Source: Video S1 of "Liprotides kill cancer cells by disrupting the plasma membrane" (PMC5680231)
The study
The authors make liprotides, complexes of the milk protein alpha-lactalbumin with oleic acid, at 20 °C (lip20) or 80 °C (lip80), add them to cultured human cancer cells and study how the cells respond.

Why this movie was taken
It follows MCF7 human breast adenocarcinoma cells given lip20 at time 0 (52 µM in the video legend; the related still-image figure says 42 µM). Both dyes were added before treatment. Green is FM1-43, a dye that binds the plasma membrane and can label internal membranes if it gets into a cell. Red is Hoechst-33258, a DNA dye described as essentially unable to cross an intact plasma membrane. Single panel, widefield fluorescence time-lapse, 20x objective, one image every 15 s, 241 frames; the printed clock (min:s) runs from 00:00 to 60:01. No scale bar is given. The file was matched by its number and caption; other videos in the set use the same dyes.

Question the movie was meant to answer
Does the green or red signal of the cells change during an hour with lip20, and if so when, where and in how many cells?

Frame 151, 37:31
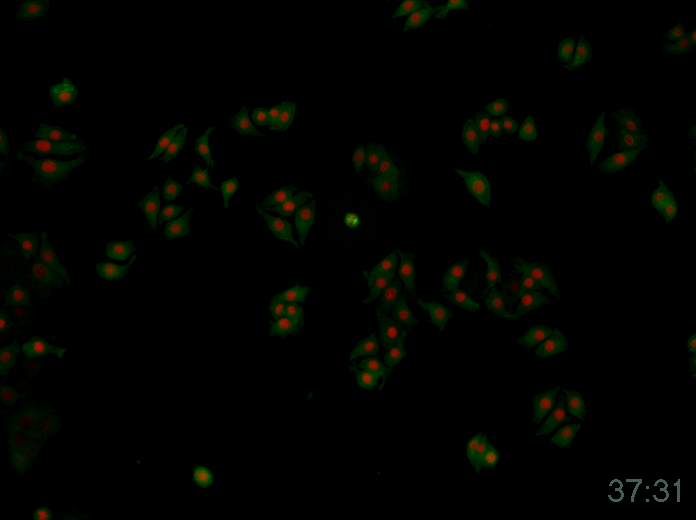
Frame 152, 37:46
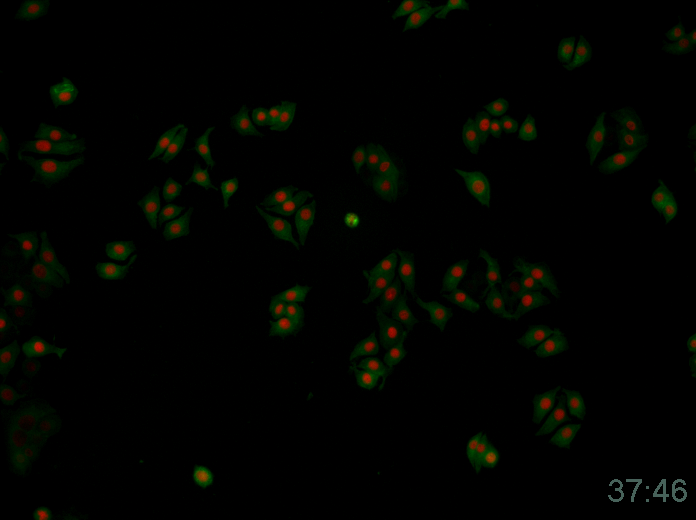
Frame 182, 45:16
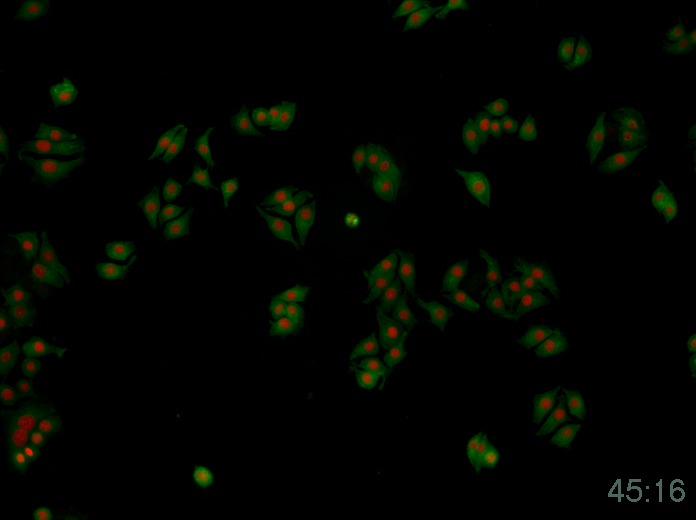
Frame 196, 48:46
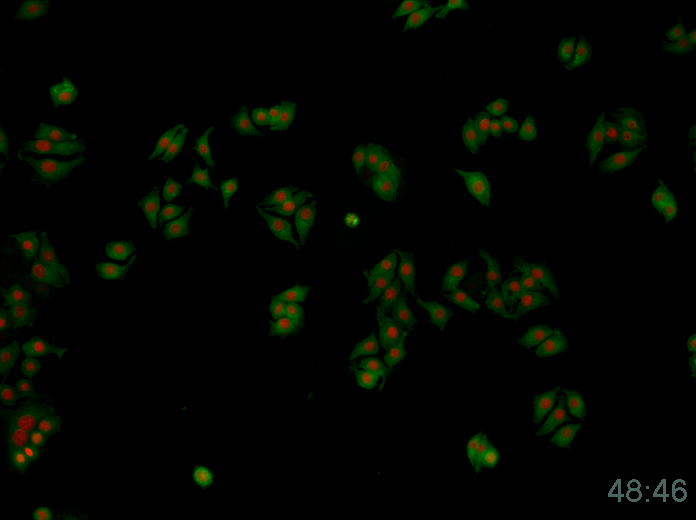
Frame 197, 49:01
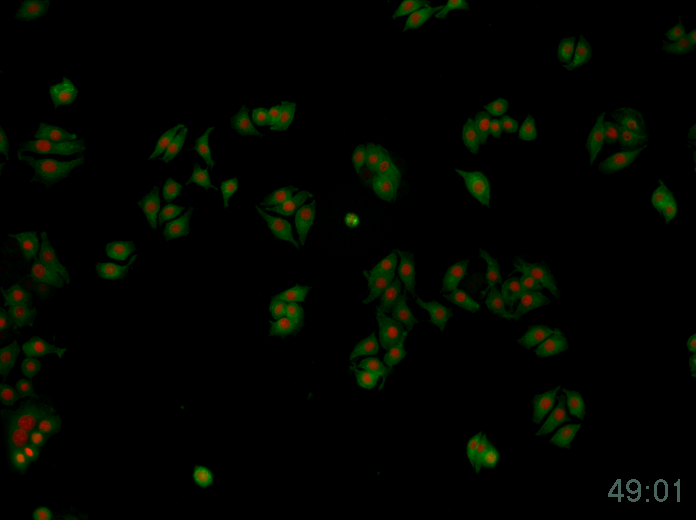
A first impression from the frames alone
Late resisters stay poor in FM1-43 as well as Hoechst, giving an internal control against routine endocytosis. Seen: cells that exclude Hoechst for 45 min or more are nearly invisible in FM1-43 beside bright neighbours, and their bodies brighten around or after Hoechst entry. Established: routine endocytosis should load FM1-43 into any living cell over tens of minutes. Inference: since resisters share the dye bath and illumination, much of the neighbours' FM1-43 gain probably reflects membrane change rather than constitutive uptake. In these cells the FM1-43 lead over Hoechst looks shortened or lost, so the order may not be universal. A flat shape or low endocytosis in resisters remains possible.

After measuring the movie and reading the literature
Membrane dye rises mainly when cells leak
In dying breast cancer cells, a green membrane dye brightened sharply in 80 of 99 measured cells around the moment a DNA dye broke into that same cell, and cells still holding out stayed dimmer than leaking neighbours, so most of the green gain appears to follow leakage; ordinary uptake was not tested directly.

What cannot be tested comes first: there is no PBS movie with FM1-43, endocytic tracer, inhibitor or height measurement, so endocytosis was never measured and the mechanism is inferred.

What is seen is that late-failing cells are dim in FM1-43. Sixteen of 106 timed nuclei take up Hoechst after frame 151, seven after about 45 min, and three more at the left edge never do. Intact cells are dimmer than failed neighbours in 13 of 13 at frame 121, 10 of 11 at frame 151 and 7 of 7 at frame 183. From frame 101 to 181 seven intact cells gained 2.6 counts while 72 failed cells gained 25.3. 'Nearly invisible' is partly black clipping, and the resisters show a faint Hoechst creep.

The test that matters is within each cell. With an unselected disc, green bends upward at the cell's own Hoechst onset in 80 of 99 cells, against 5.7% at random times while intact and 13.2% after failure. In lip80 movies it does so in 73 of 82 (S2) and 64 of 66 (S4); in S5, with calcium, only 8 of 16, close enough to its 25% random rate that S5 does not confirm it. Green at onset is unrelated to onset time in S1 (rho 0.04, n=105), where steady uptake predicts a rise. Thin or badly lit cells are unlikely: 20 of 22 late cells reach 13 counts or more within minutes.

Results against this reading: 19 of 99 cells lack the bend, including 4 of the 14 latest; one S5 measure rises with onset time (rho 0.47, n=21); the ring measure made late cells greener; and early failers are already somewhat greener at frames 51-76, weakly so without the left edge or between neighbours.

So the first reader's inference that most FM1-43 gain follows membrane change is supported for the counted cells in S1, S2 and S4. The lost FM1-43 lead in late cells is not (rho -0.18, p=0.08). Nor are resisters a clean endocytosis control, because they too had liprotide.

The paper reports nuclear Hoechst with cytoplasmic FM1-43 after permeabilisation and stills in Figs 2 and 4. The principle is standard: PMC4942495 says FM1-43 loads endosomes over hours and reaches internal membranes through a lesion. What remains new is single-cell timing under liprotide, a sound but ordinary check of the dye.

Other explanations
1. Resisters are thin, out of focus or poorly lit (about 6%). Against: 20 of 22 late cells reach 13 counts or more within about 5 min of Hoechst onset, and late cells are not dimmer after onset (15.2 v 6.3-6.8). Height was not measured.
2. Ordinary endocytosis lights the early cells and is low in resisters (about 8% as the main cause). Against: early cells also stay dim until their own onset (47 of 55 with onset before frame 101 show the kink). For: the S5 result and the early-brighter trend; untested with tracer or inhibitor.
3. Display clipping or glow as the main cause (about 4%). Clipping exaggerates the contrast but cannot place kinks at each cell's own time.
4. For the small pre-onset creep only: slow leak, surface lipid rearrangement or endocytosis, not separable. FM1-43 and faint Hoechst correlate weakly among intact cells at frame 101 (rho 0.35, p=0.03, n=40) but not at frames 121, 151 or 183.

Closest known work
Nearest: PMC4942495 (passages opened). It states that FM1-43 cannot cross bilayers, labels the surface and over hours endosomes, that endocytic accumulation is insignificant in a typical repair experiment, and that a lesion lets dye reach internal membranes. Same principle; differs in using laser wounds over minutes.
PMC5696365 (passages opened): MCF7, same dye pair and microscope, FM1-43 uptake read as membrane damage; osmotic, detergent, heat and laser injury.
PMC7432481 (passages opened): FM1-43 binds internal membrane after laser injury of myoblasts.
PMC1624827 (passages opened): FM1-43 brightening read as surface phospholipid rearrangement after electric pulses; possible source of the pre-onset rise.
PMC4302650 (search result only): ox-LDL causes FM1-43 entry in stem cells.
Left as new: per-cell timing and the intact-neighbour comparison under liprotide, a routine extension.

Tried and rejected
Ring ROI: late cells seemed greener at onset; not seen with the fixed disc, overlap inferred. Step-selected pixels favour pixels that jump, so the kink counts were redone without selection and with random-time controls, which lowered the S1 rate from 78-100% per group to 80 of 99 overall and S5 stayed weak. Shortened FM1-43 lead: not supported. Thinness, illumination, halo: argued against. FM1-43 as a forecast of failure: weak and spatially confounded.

